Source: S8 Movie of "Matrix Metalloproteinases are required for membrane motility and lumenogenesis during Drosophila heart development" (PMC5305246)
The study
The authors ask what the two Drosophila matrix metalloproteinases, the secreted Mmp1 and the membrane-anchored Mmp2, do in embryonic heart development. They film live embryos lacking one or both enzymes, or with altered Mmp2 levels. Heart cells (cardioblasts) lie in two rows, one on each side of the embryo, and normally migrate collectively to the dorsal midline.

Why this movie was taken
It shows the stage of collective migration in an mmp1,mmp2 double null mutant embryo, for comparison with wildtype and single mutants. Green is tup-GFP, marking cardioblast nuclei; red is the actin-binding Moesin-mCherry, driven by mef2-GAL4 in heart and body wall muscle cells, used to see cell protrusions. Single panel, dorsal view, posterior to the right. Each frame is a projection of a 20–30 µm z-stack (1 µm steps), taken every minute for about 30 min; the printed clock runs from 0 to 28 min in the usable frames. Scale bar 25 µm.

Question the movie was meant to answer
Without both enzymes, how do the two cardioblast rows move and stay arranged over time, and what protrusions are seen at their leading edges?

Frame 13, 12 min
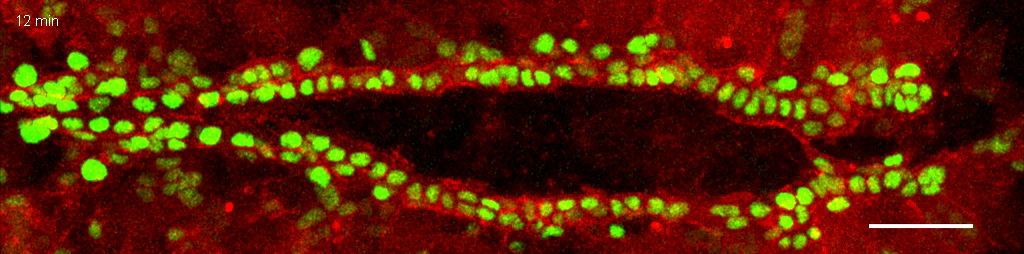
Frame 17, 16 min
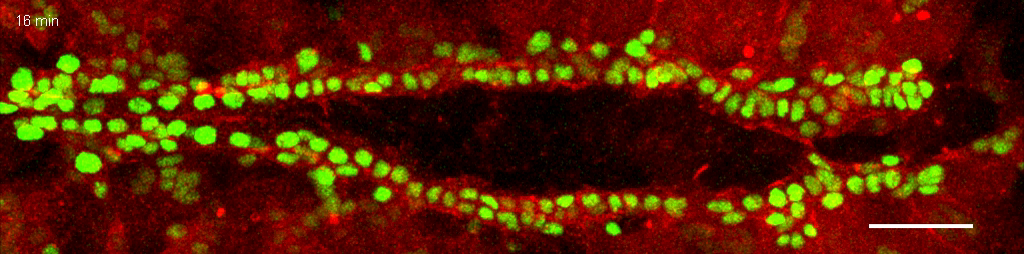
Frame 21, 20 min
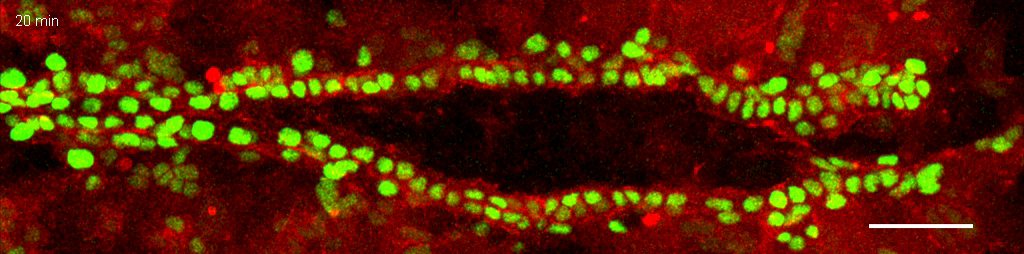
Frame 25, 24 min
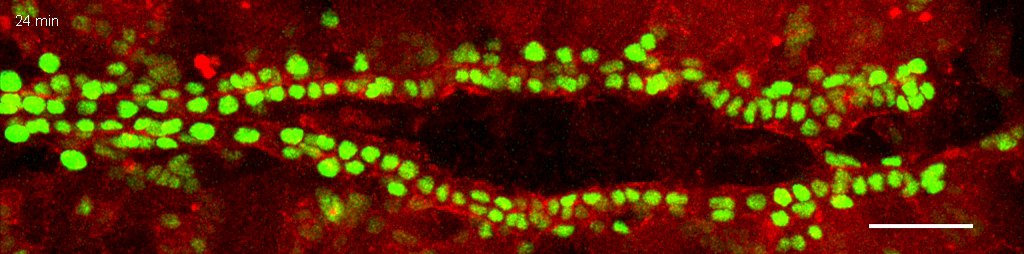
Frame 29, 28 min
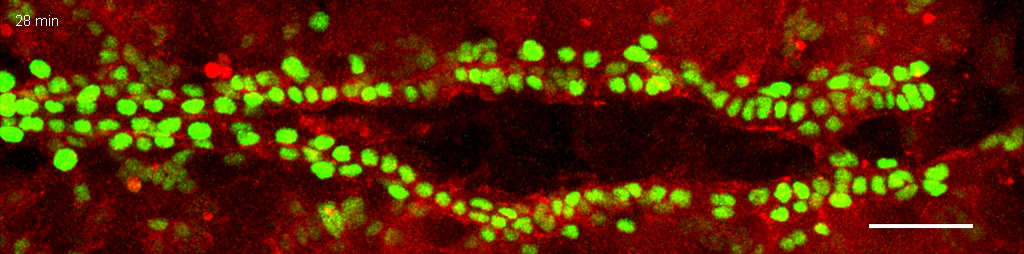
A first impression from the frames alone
Elongated nuclei gather medial to the row at the site of midline contact. An elongated nucleus slides about 5 µm along the leading edge, past stationary row nuclei, and joins the nucleus at the base of the Moesin strand. By 24–28 min at least two elongated tup-GFP nuclei lie medial to the row there, while the row behind them stays in file. Individual cells leaving the collective and converging on the first contact is not part of the simple model of two rows meeting. It may reflect attraction to the contact, pulling by the strand, or displaced cells gliding on uncleaved matrix. They could be non-cardioblast tup-positive cells at another depth, such as remaining amnioserosa cells.

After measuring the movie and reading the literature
One heart-region nucleus slides past its row
In one fly embryo lacking both matrix-cutting enzymes, one of three nuclei on the inner side of a heart cell row slid about 6 µm past stationary neighbours in five minutes and packed against a second at the base of the first bridge between the two sides; what cell it belongs to, and whether the bridge drew it there, is untested.

What could not be tested comes first: cell identity, depth, cell outline and repetition in a second double-mutant embryo. The movie is a projection with a nuclear marker shared by several heart-region cell types, and there is one such movie. So the cause is untested.

What is seen: in this mmp1,mmp2 embryo the first posterior bridge of Moesin-rich membrane joins the two sides at about frame 11-12. Close to its lower base lie three tup-GFP nuclei medial to the file. One of the three slides. After local registration the row nuclei beneath it and a red punctum on the leading edge stay put, while the elongated nucleus moves about 6.3 µm anteriorly from frame 15 to 20, passes the punctum and meets the nucleus at the bridge base. That is about 1.3 µm/min; the paper plots about 0.3 µm/min for this genotype's migration, a different measure. The pair then packs into a rounder mass. Drift and focus cannot explain a slide past landmarks a few micrometres away.

What goes against the first reading: the brightest nucleus was medial from the first frame and the slider was faintly medial by frames 7-8, both before the bridge. The slider first drifted away from it. Only one of three nuclei is seen separating from the row, and that happens around an abrupt imaging change between frames 8 and 9. The slider was never seen inside the row. 'Individual cells leaving the collective and converging on contact' is thus not shown, and a nucleus could have moved within a stationary long cell.

Controls: by eye, 0 of 5 other movies show such a slide, one of them checked only as five whole frames. Mmp2-RNAi has nuclei in and beside a midline strand, a loose parallel. A crude medial-outlier count is 7.5% here, 2.5% in wildtype, 4.5% in mmp1, 3.1% in mmp2, 11.4% in RNAi and 10.2% with extra Mmp2, which does not follow loss of matrix cutting in any simple way. An automatic tracker missed the known slide and reported more large slides in wildtype than in the mutant; it is unreliable and lends no support.

The source paper states that rows are disrupted and cardioblasts clump in this movie. Fig 5D appears to show this embryo and Fig 5D' nuclei in the gap, neither remarked on. S2 Fig stayed unopened. Searches and keyword passages of the integrin paper gave no description of such sliding, but little was opened.

Judgement: one real, small rearrangement in a disorganised row, most likely an instance of the known clumping; attraction to the contact rests on a single event.

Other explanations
(1) Non-cardioblast tup-positive cells (pericardial, amnioserosa or other) at another depth, about 30%. For: elongated nuclei; C is as bright as lateral pericardial-like nuclei and medial before any contact; B overlaps the red punctum in projection. Against: no comparable nuclei fill the dark gap, and A emerges at the row. Not excluded. (2) Directed attraction to, or pulling by, the strand, about 10%. For: the slide starts about 4-5 min after the strand joins the sides and ends at its base. Against: 1 event in 1 embryo; only 1 of 3 medial nuclei makes it; B drifts the other way first, while the strand is already there; neighbouring row nuclei are not pulled. (3) Nuclear movement inside a long stationary cell rather than cell migration: compatible with all of the above; no cell outline separates them. (4) Drift, focus or splice artefact for the slide, under 3%: stationary row nuclei and punctum exclude it; focus could account for how A and B first appear near frames 8-9.

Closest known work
Nearest opened: PMC5305246 (source): same movie, reports row disruption and clumping. What is left as new is only the description of one nucleus sliding 6 µm along the inner edge past fixed neighbours to the bridge base. PMC3305622 (integrins in cardioblast polarisation; opened at keyword passages only): cardioblast rows and amnioserosa in integrin mutants, with amnioserosa cells identified near the heart in sections; those passages do not describe sliding medial nuclei. Search openings only, not opened: PMC11947472 (modelled cell matching between rows); PMC4068974 (laminin and collagen IV cardiac matrix mutants); PMC11230208/PMC11698496 (lymph gland niche collective migration).

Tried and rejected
Drift or registration error: rejected by fixed row nuclei and red punctum. Automatic tracking of sliding nuclei in six movies: did not recover B in the main movie, and found more slides over 5 µm in WT (5), mmp1 (5) and Mmp2 overexpression (8) than in the double mutant (1); many hits lie in dense anterior clusters where linking is unreliable, so it is used neither for nor against, but it gives no support for a mutant-specific excess of sliding. Medial-outlier count: flags the region but pools both rows; weak. 'Gathering is triggered by contact': not supported, since C was medial from frame 1 and B faintly so by frames 7-8. 'Nuclei leave the row': seen for 1 of 3 (A), at the refocus.

